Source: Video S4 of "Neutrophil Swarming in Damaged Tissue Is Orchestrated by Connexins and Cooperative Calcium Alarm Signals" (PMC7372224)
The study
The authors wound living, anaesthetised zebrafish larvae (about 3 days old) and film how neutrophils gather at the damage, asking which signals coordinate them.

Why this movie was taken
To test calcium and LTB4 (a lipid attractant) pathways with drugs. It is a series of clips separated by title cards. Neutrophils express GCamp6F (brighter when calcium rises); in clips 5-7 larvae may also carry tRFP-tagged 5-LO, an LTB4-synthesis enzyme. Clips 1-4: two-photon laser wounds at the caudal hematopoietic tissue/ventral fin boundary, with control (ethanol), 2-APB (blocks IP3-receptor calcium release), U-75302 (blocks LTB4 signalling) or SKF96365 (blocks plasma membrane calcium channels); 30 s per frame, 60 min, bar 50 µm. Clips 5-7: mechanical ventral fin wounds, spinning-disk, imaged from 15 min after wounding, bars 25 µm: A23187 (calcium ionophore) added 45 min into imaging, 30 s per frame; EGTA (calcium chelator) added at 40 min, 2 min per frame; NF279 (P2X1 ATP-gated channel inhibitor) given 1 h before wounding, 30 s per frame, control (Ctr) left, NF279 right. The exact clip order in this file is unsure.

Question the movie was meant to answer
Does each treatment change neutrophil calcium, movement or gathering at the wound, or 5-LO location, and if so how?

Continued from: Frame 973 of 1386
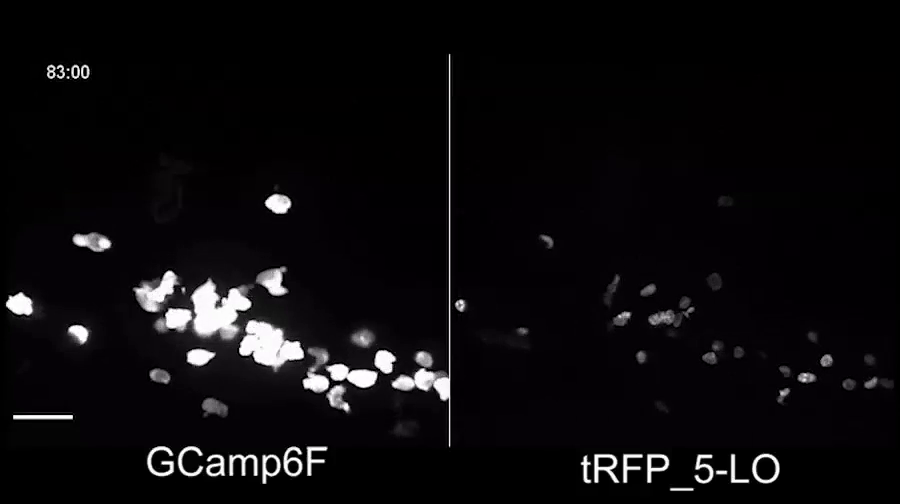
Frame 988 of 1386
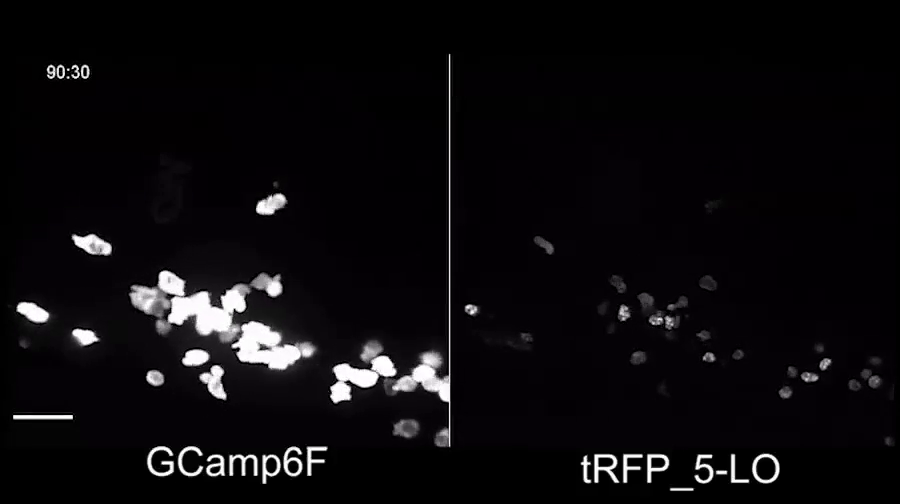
Under ionophore, both neutrophil clusters persist with high calcium and keep taking in cells, although growth is now piecemeal. Two or so neutrophils from the calcium-high file lengthen across the gap to the niche-border cluster at 84:30–86:00 and merge with it by 87:30, leaving a clear gap behind. High calcium therefore does not prevent short, directed crawling. A dim cell beside the clusters bends, stretches and brightens by 90:30 as it closes in, while low-calcium cells become visible deeper in the niche. This again fits local relay, but gradual drug entry could give the same order. An isolated cell away from the clusters also gains calcium, so contact with a cluster is not required.

5-LO now appears as bright spots or uneven edges in several calcium-high cells of the clusters and file, which strengthens the case for redistribution, probably to nuclear envelopes. At least one equally calcium-high neighbour keeps a smooth, faint patch, so the shift is not uniform, and LTB4 output remains unseen.

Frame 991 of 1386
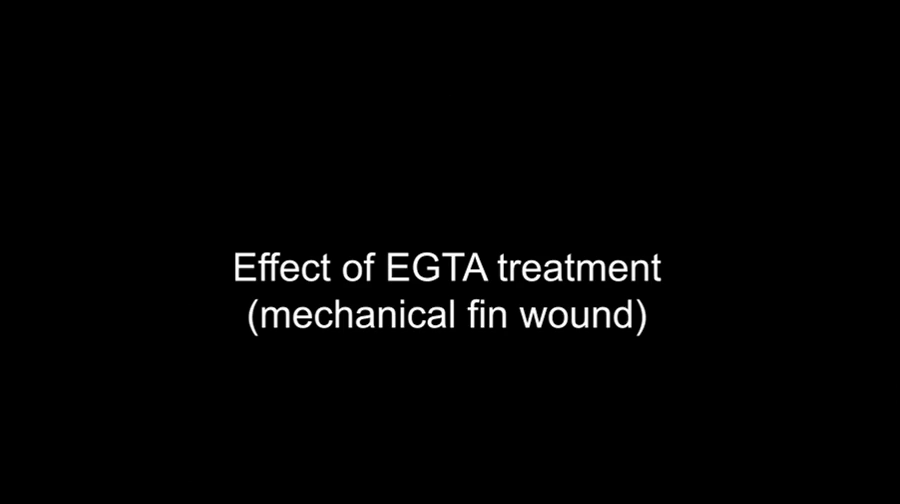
The next test reverses the ionophore's: EGTA binds calcium outside cells, so it asks whether neutrophils that have already gathered at a mechanical fin wound need continued calcium entry to keep their signal, their cluster and any 5-LO at the nuclear envelope. Only the title card is visible, so no response can be judged yet.

The ionophore clip ended with calcium still high in both clusters, so it shows no recovery and cannot say whether clusters persist once calcium falls. EGTA, added at 40 minutes, can address that. If entry sustains the signal, GCamp6F should fall soon after addition; if 5-LO's position depends on it, rims or spots should return to filled nuclear patches, and the cluster may then loosen.

From other work, EGTA also weakens calcium-dependent adhesion between cells, so dispersal alone would not prove lost LTB4 relay. Slow penetration into tissue could delay the effect, and two-minute sampling could miss brief calcium flashes.

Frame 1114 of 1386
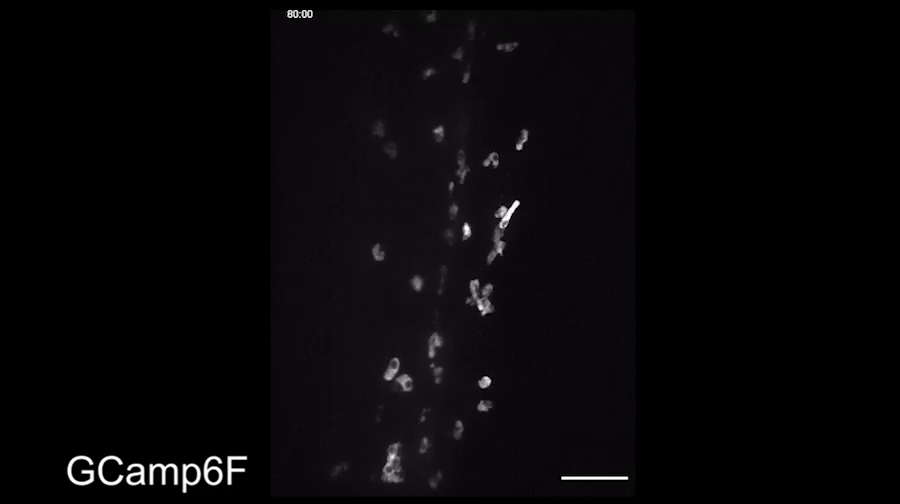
Neutrophils gathered at the fin wound lose most of their high calcium after EGTA, so their sustained signal probably depends on continued entry from outside. By 24:00 many had left the niche and formed calcium-high groups along the wound edge. By 40:00 the uppermost group was larger and brighter, so the signal was not already fading overall when calcium was depleted.

The loss runs from the wound inward. The lowest fin group has dimmed by 44:00, and the calcium-high area in the fin falls by more than half by 48:00 and to about a fifth by 52:00, while calcium-high cells still in the niche hold through 44:00, begin to dim by 48:00 and lose theirs only by 58:00. That order fits EGTA entering through the exposed fin and argues against bleaching or focus alone. The groups loosen into separate cells without new growth, and small bright fragments by the lowest one may come from a damaged cell.

At 80:00 smaller, looser groups remain, and one elongated cell at the wound is brighter. The fin signal has partly recovered while the niche stays dim, so the block is incomplete or stores contribute. Lost relay, weakened adhesion or natural resolution could explain the loosening. This clip does not show 5-LO, so its position cannot be followed here.

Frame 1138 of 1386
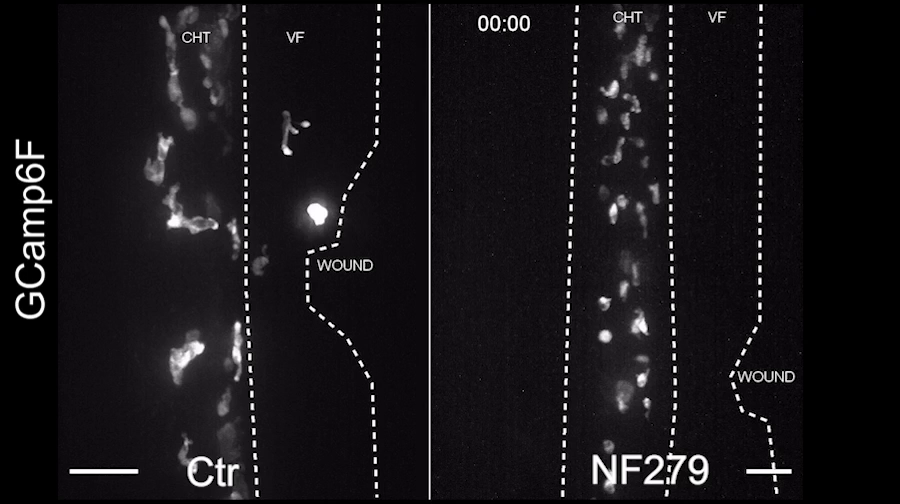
About 15 minutes after a mechanical fin wound, control neutrophils have begun to enter the ventral fin, and one has very high calcium. This compact, rounded cell sits beside the wound, while a branched cell, probably a neutrophil extending several protrusions, lies farther along the fin and a dim one has just left the niche. The calcium-high cell resembles the persistent contact cells of the undrugged laser clip, so it may be an early source of relay signals, although calcium overload in a dying cell is possible.

With NF279, no neutrophils are visible in the fin. Many remain in the CHT, some with moderate calcium, so responders are available and calcium is not abolished. Because the drug was given before wounding, this difference would fit ATP acting through P2X1 to drive early activation or recruitment. However, the treated wound lies farther from the niche (roughly 35 versus 20 µm, if both bars are 25 µm), so later arrival alone could explain it. The coming frames must show whether these cells eventually enter and sustain calcium.

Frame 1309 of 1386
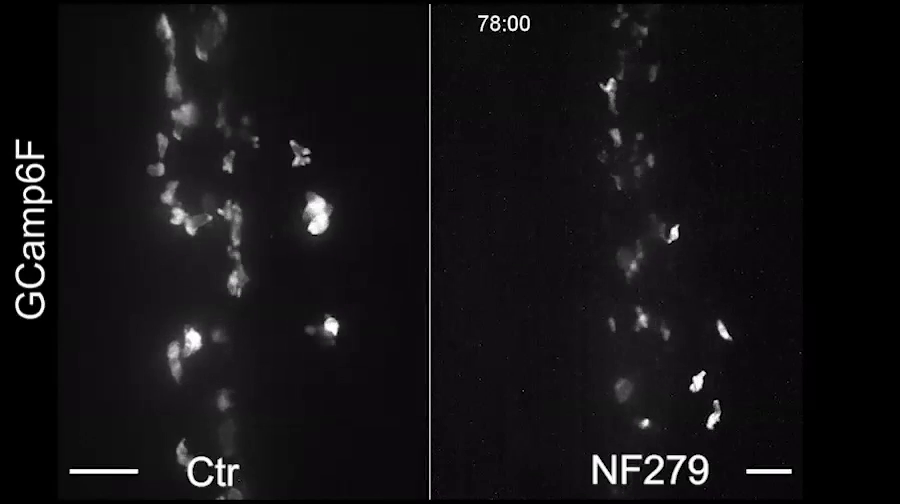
Control neutrophils build and hold a compact, calcium-high cluster, while NF279-treated ones approach the wound late and mostly stay separate. In the control, the branched cell crawls to the calcium-high cell, touches it by 06:00 and is no longer separate by 09:00; the combined, lobed mass covers more than twice its starting area by 19:30. An elongated, calcium-high cell lies against it from 45:00 to 51:00 and is absorbed by 55:30. The mass stays intensely bright until about 75:00, dimming by 76:30–78:00. Another neutrophil crawls to the wound's other side, where its calcium rises and falls without attracting a crowd.

With NF279, single calcium-high neutrophils emerge at the niche border by 21:00 and crawl along it. Two touch there briefly at 45:00 without staying together. One ventures farther into the fin at 51:00, and by 67:30–78:00 two or three lie near the wound, elongated and calcium-high but apart. NF279 therefore does not abolish calcium, migration or contact between cells. P2X1 may instead sustain the contact-cell calcium that feeds relay, probably through LTB4, although incomplete block, the more distant wound or larval variation could also explain the missing cluster.

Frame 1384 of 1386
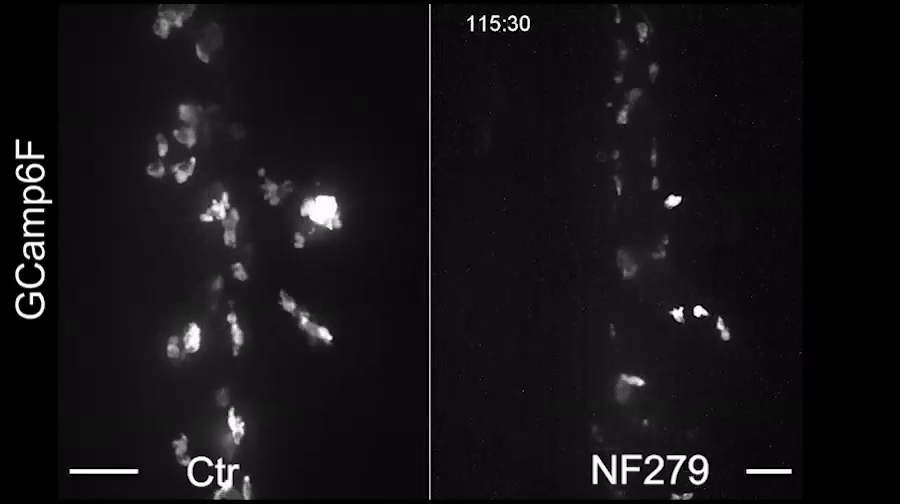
Control neutrophils renew and enlarge their calcium-high cluster, while NF279-treated cells meet in the fin but do not hold together. The control cluster brightens again by about 82:30–84:00, grows a broader, lobed outline by 90:00, is largest around 106:30–109:30 and is still intense at 115:30, so its dimming at 78:00 was only a pause. Neutrophils repeatedly stretch from the niche toward it, and dimmer cells lie at its edge at the end. This fits continuing relay from calcium-high cells, although calcium overload in dying cells could also keep it bright.

On the wound's other side, a calcium-high cell now gains neighbours that touch, separate and line up again, so high calcium alone does not secure a stable cluster.

With NF279, two calcium-high cells come into contact by 99:00–100:30 and produce a brief, very bright flash at 102:00 with a glow across the fin. From 105:00 only one is distinct, so the other merged, died or left focus. New cells then enter from the niche, and three lie in a spaced row from 112:30 to 115:30. P2X1 therefore seems unnecessary for single-cell calcium, migration or contact, but may support the sustained signal that holds a cluster. One larva per condition and different wound distances leave this unproven.

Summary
Neutrophils at a wound appear to use calcium in two phases. A brief alarm spreads through the caudal hematopoietic tissue, then a few cells touching damage hold high calcium while others gather. In the undrugged larva, the alarm was strong by 01:00 and largely gone by about 03:00; a small calcium-high group appeared at about 15:00 and persisted from 21:00 to 59:30 among dimmer cells. From other work, such cells could release LTB4, but no frame shows this lipid.

With 2-APB, the alarm was slight; one contact body stayed calcium-high until about 44:30 and another flared in episodes, without a swarm. With U-75302, the alarm was strong, and the later cluster grew but stayed loose and mostly dim. With SKF96365, the alarm was patchy, single cells flared and one broke apart. A23187 was followed, about 20 minutes later, by widespread high calcium, recruitment and clustering. After EGTA (40:00), calcium fell first in the fin, by 52:00, then in the niche, by 58:00, and groups loosened. Control neutrophils held a cluster to 115:30, while NF279-treated cells met only briefly.

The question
Partly. Calcium entry is best supported: A23187 raised calcium and clustering followed (frames 838–988), while EGTA dimmed and loosened existing groups (1114). Gathering was weaker with 2-APB (277–325), SKF96365 (502–628) and NF279 (1138–1384), and less compact with U-75302 (472), compared with control (172). Only 2-APB and perhaps SKF96365 reduced the alarm; U-75302 did not (346), but its contact calcium was later and smaller. No drug abolished movement or single-cell calcium. 5-LO became spotted or uneven under ionophore (973–988), suggesting but not proving nuclear-envelope translocation; the outermost cell's split 5-LO preceded the drug (838). The other drugs' effects on 5-LO were not shown. One larva per condition, different wound positions and limited drug specificity prevent firm pathway conclusions.

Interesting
1. Under SKF96365, a calcium-high body inside the wound went from oval to crescent and scattered into bright pieces between 53:00 and 56:00, yet no swarm formed. In other zebrafish wounds, pioneer neutrophils release such fragments at the start of swarming (PMC8298094), so fragmentation may not be enough without calcium entry in the responders. Confidence is high for the break-up, low for the cause; film a DNA or death dye and labelled macrophages together, with and without the drug.

2. Under A23187, calcium rose first in fin cells, then along the niche, and several cells brightened as they approached clusters. EGTA also acted fin first, which makes slow drug penetration more plausible, but relay could contribute. Add ionophore with and without LTB4-receptor block, tracking its spread with a co-applied dye of similar permeability.

3. High calcium did not always arrest neutrophils or hold them together: ionophore-exposed cells crawled into a cluster (84:30–87:30), and control neighbours across the wound touched and separated. Duration or location of calcium may matter more than level. I am fairly confident of the behaviour, not its cause; raise calcium optogenetically in single cells for set times and measure speed, adhesion and neighbour recruitment.

